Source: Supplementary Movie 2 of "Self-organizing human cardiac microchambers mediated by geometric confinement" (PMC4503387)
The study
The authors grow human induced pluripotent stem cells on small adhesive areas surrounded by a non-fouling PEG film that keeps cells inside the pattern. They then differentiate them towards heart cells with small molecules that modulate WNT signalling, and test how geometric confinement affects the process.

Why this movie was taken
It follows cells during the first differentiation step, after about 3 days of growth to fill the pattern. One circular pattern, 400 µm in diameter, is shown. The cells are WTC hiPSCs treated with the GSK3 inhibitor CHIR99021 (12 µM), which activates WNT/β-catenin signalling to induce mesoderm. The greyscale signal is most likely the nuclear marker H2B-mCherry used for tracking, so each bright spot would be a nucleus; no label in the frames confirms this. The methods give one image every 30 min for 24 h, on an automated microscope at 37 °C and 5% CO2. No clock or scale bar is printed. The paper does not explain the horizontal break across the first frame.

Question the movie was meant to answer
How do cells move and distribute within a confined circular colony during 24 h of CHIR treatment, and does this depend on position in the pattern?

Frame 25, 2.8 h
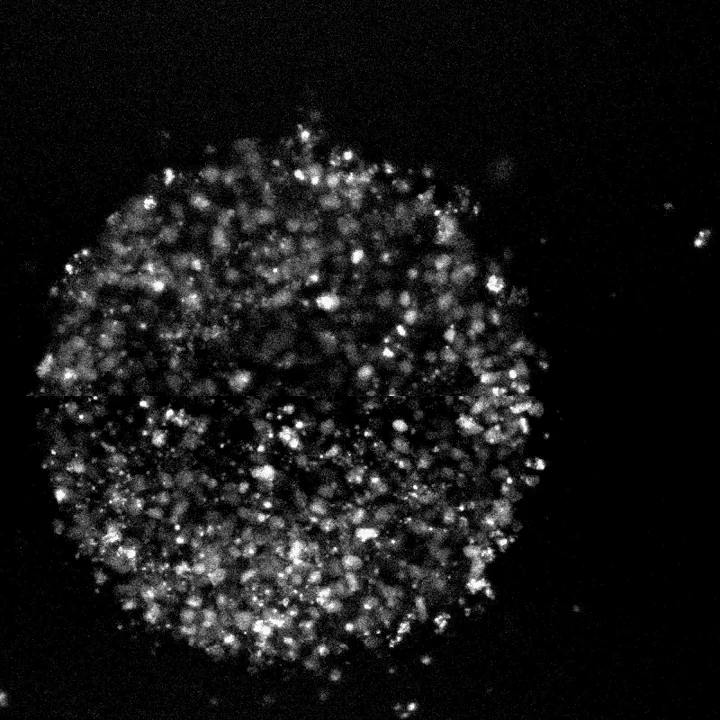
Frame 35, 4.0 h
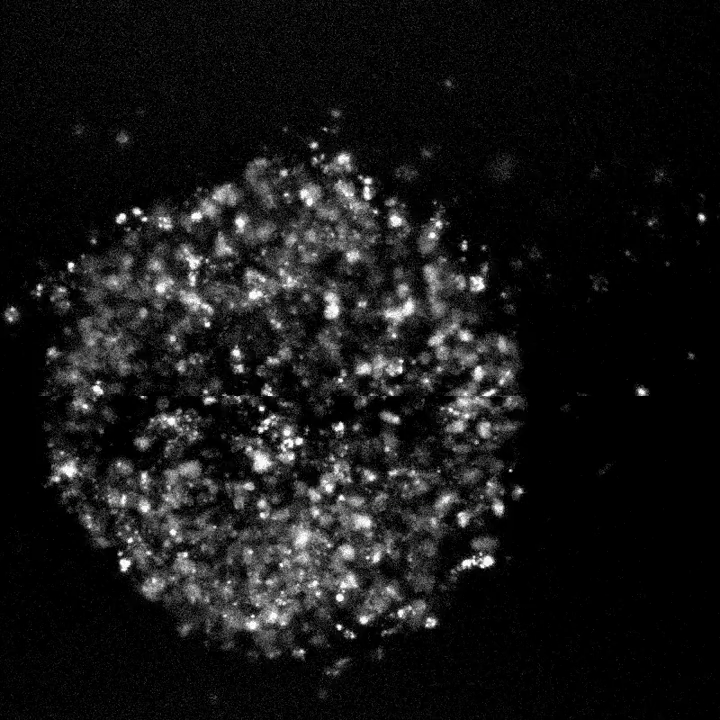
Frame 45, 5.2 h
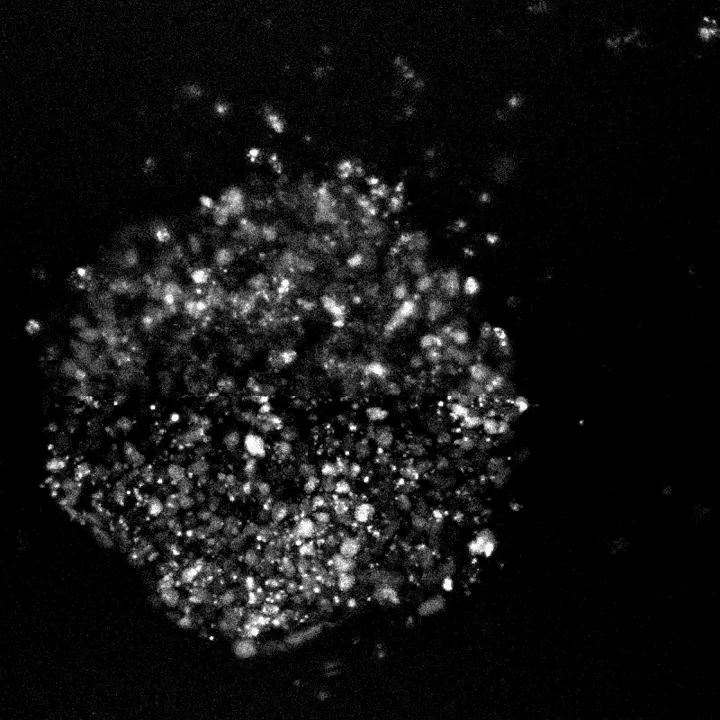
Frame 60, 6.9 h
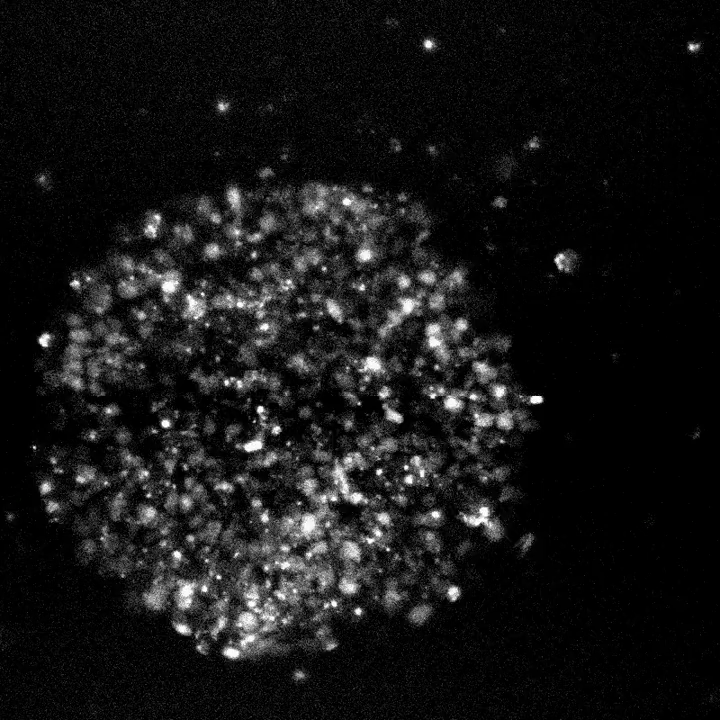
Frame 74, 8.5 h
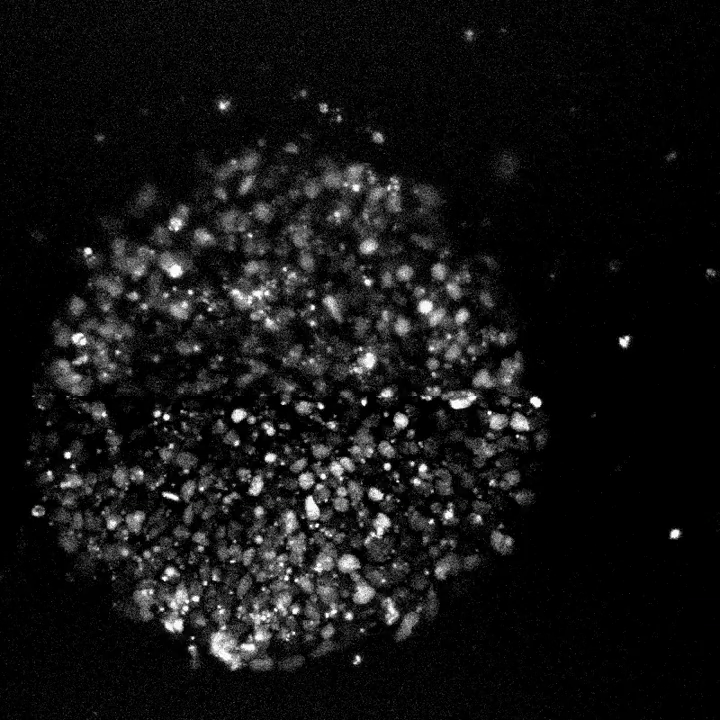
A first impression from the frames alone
The colony contracts as one body and then spreads back to its starting width. Nuclei on all sides move inward from about 2.3 to 5.2 h, then outward by about 20 µm between 6.3 and 11.9 h. Opposite sides move in opposite directions while a blurred speck off the disc stays fixed, so stage drift is excluded. The background does not mention this reversal. Actomyosin contraction after CHIR, followed by junction relaxation or re-adhesion, could produce it. Loss of dying rim cells could account for part of the narrowing but not for coherent inward motion in the interior.

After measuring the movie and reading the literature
A stem-cell disc narrows, then spreads back
In the one disc filmed, human stem cells switched into a heart-inducing medium drew inward until the disc was about a tenth narrower at roughly 5 hours, then spread back to about the starting width by roughly 12 hours; the cause was not tested.

First, what could not be tested. There is one disc and no control, so neither the cause nor how often this happens can be decided. No other movie of the paper shows this step.

What is seen is solid for width. Each image joins two separately focused tiles, and the speck used by the first reader lies in only one, so I measured motion within each tile, where opposite sides moving oppositely cannot be drift. Width fell from about 500 to 444 px in the upper half and 460 in the lower by roughly 5-6 h, and returned to 492 and 510 px by about 11.5 h. The nuclei moved with it: 106 of 110 upper and 115 of 123 lower patches moved inward, then 106 of 110 and 114 of 123 outward. The method recovered imposed scaling and ignored blur.

Several results went against the first reader or my own first reading. The lower half showed no vertical shrinkage (43 of 82 patches), so contraction 'as one body' on all sides is not shown. Bright area did not recover: 230k px at the start, 193k at the return. After 12 h the upper half shrank vertically again (51 of 67 patches), so a partial second contraction is possible. Following the flow, shrinkage and return largely cancel, leaving 4.5-6.4 px outward, while 12-16 px comes later. The cycle therefore explains less of the paper's outward migration than I first suggested, and the centre was already thinning during the return.

The inward half is a known kind of event. PMC13108843 reports rapid edge retraction of stem-cell colonies after CHIR, unaffected by blocking caspases, and rising phospho-myosin. Active contraction is thus plausible, but that myosin data is later and keeps rising, so it does not explain the return. Fragment-like puncta rose with the narrowing, so death may contribute. CHIR, new medium without insulin and plate transfer came together. Re-adhesion or loosening junctions for the return is a guess.

The source paper does not describe the cycle. I opened Figs 1 and 2 and Supplementary Figs 4, 7, 8, 9 and 10. All but the tracks are endpoints; one perimeter track goes out and back and is called random.

What is left as new is the return, in one confined disc; the preprint most likely to show it could not be opened. Replicate discs with vehicle, medium alone, and myosin and caspase inhibitors, filmed also from the side, would settle cause and generality.

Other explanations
1. Drift, stitching, focus as the source of the main effect: under 3%. Opposite motion within one tile and the blur test argue against it. They do limit the bottom edge and k0-4.

2. Medium change, insulin withdrawal, cooling or plate transfer rather than CHIR (all coincide): about 30% as sole trigger. No control; untested.

3. Cell death: puncta per nucleus-like spot rise from about 0.9-1.0 (k0-4) to 1.7 (k8-9) and fall to 1.13 by k21. This parallels the narrowing and speaks for a contribution. Against sole cause: interior convergence; published caspase-inhibitor result, in unpatterned colonies. The count is also changed by focus and mitosis. About 15% as main cause.

4. Doming then flattening seen in projection: about 30% as accompanying process; no side view.

5. Growth refilling the disc: nucleus-like counts 327 (k10), 331 (k20), no rise. About 10% as main driver of return; counts are crude in a crowded, partly defocused sheet.

6. One-off behaviour of this disc: cannot be excluded.

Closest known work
Nearest opened: PMC13108843 (J Cell Biol 2026). Same: rapid edge retraction of hiPSC colonies after CHIR; caspase inhibition does not stop it; phospho-myosin rises at 24-48 h. Differs: unpatterned, bright field; in passages read, no return to starting width and no interior nuclear flow. Its Video 1 was not viewed.

What is left as new: the return by about 12 h and the interior flow, in one confined disc.

Also opened: PMC10244346, colony area and optical flow over 0-12 h of CHIR, used to predict dose and described as contraction velocity; no contraction-return cycle in passages read. PMC5989659, early CHIR cell death then growth. PMC13248853, later stages of micropatterned cardioids.

Not readable: Hookway 2024 (PMC13344612), cited for the same retraction and may show the return; PMC9054036.

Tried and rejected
Speck as fiducial for the whole field: rejected. Intensity outline: failed as the centre dimmed, replaced. Small search window for k0-6: replaced by larger. Focus as cause: rejected by blur test. Uniform contraction on all sides: not supported at the bottom. No second contraction after k22: withdrawn, upper tile shrinks vertically. Return as a large part of the paper's outward migration: weakened by the flow-following test. Replication and CHIR versus medium: cannot be tested here.

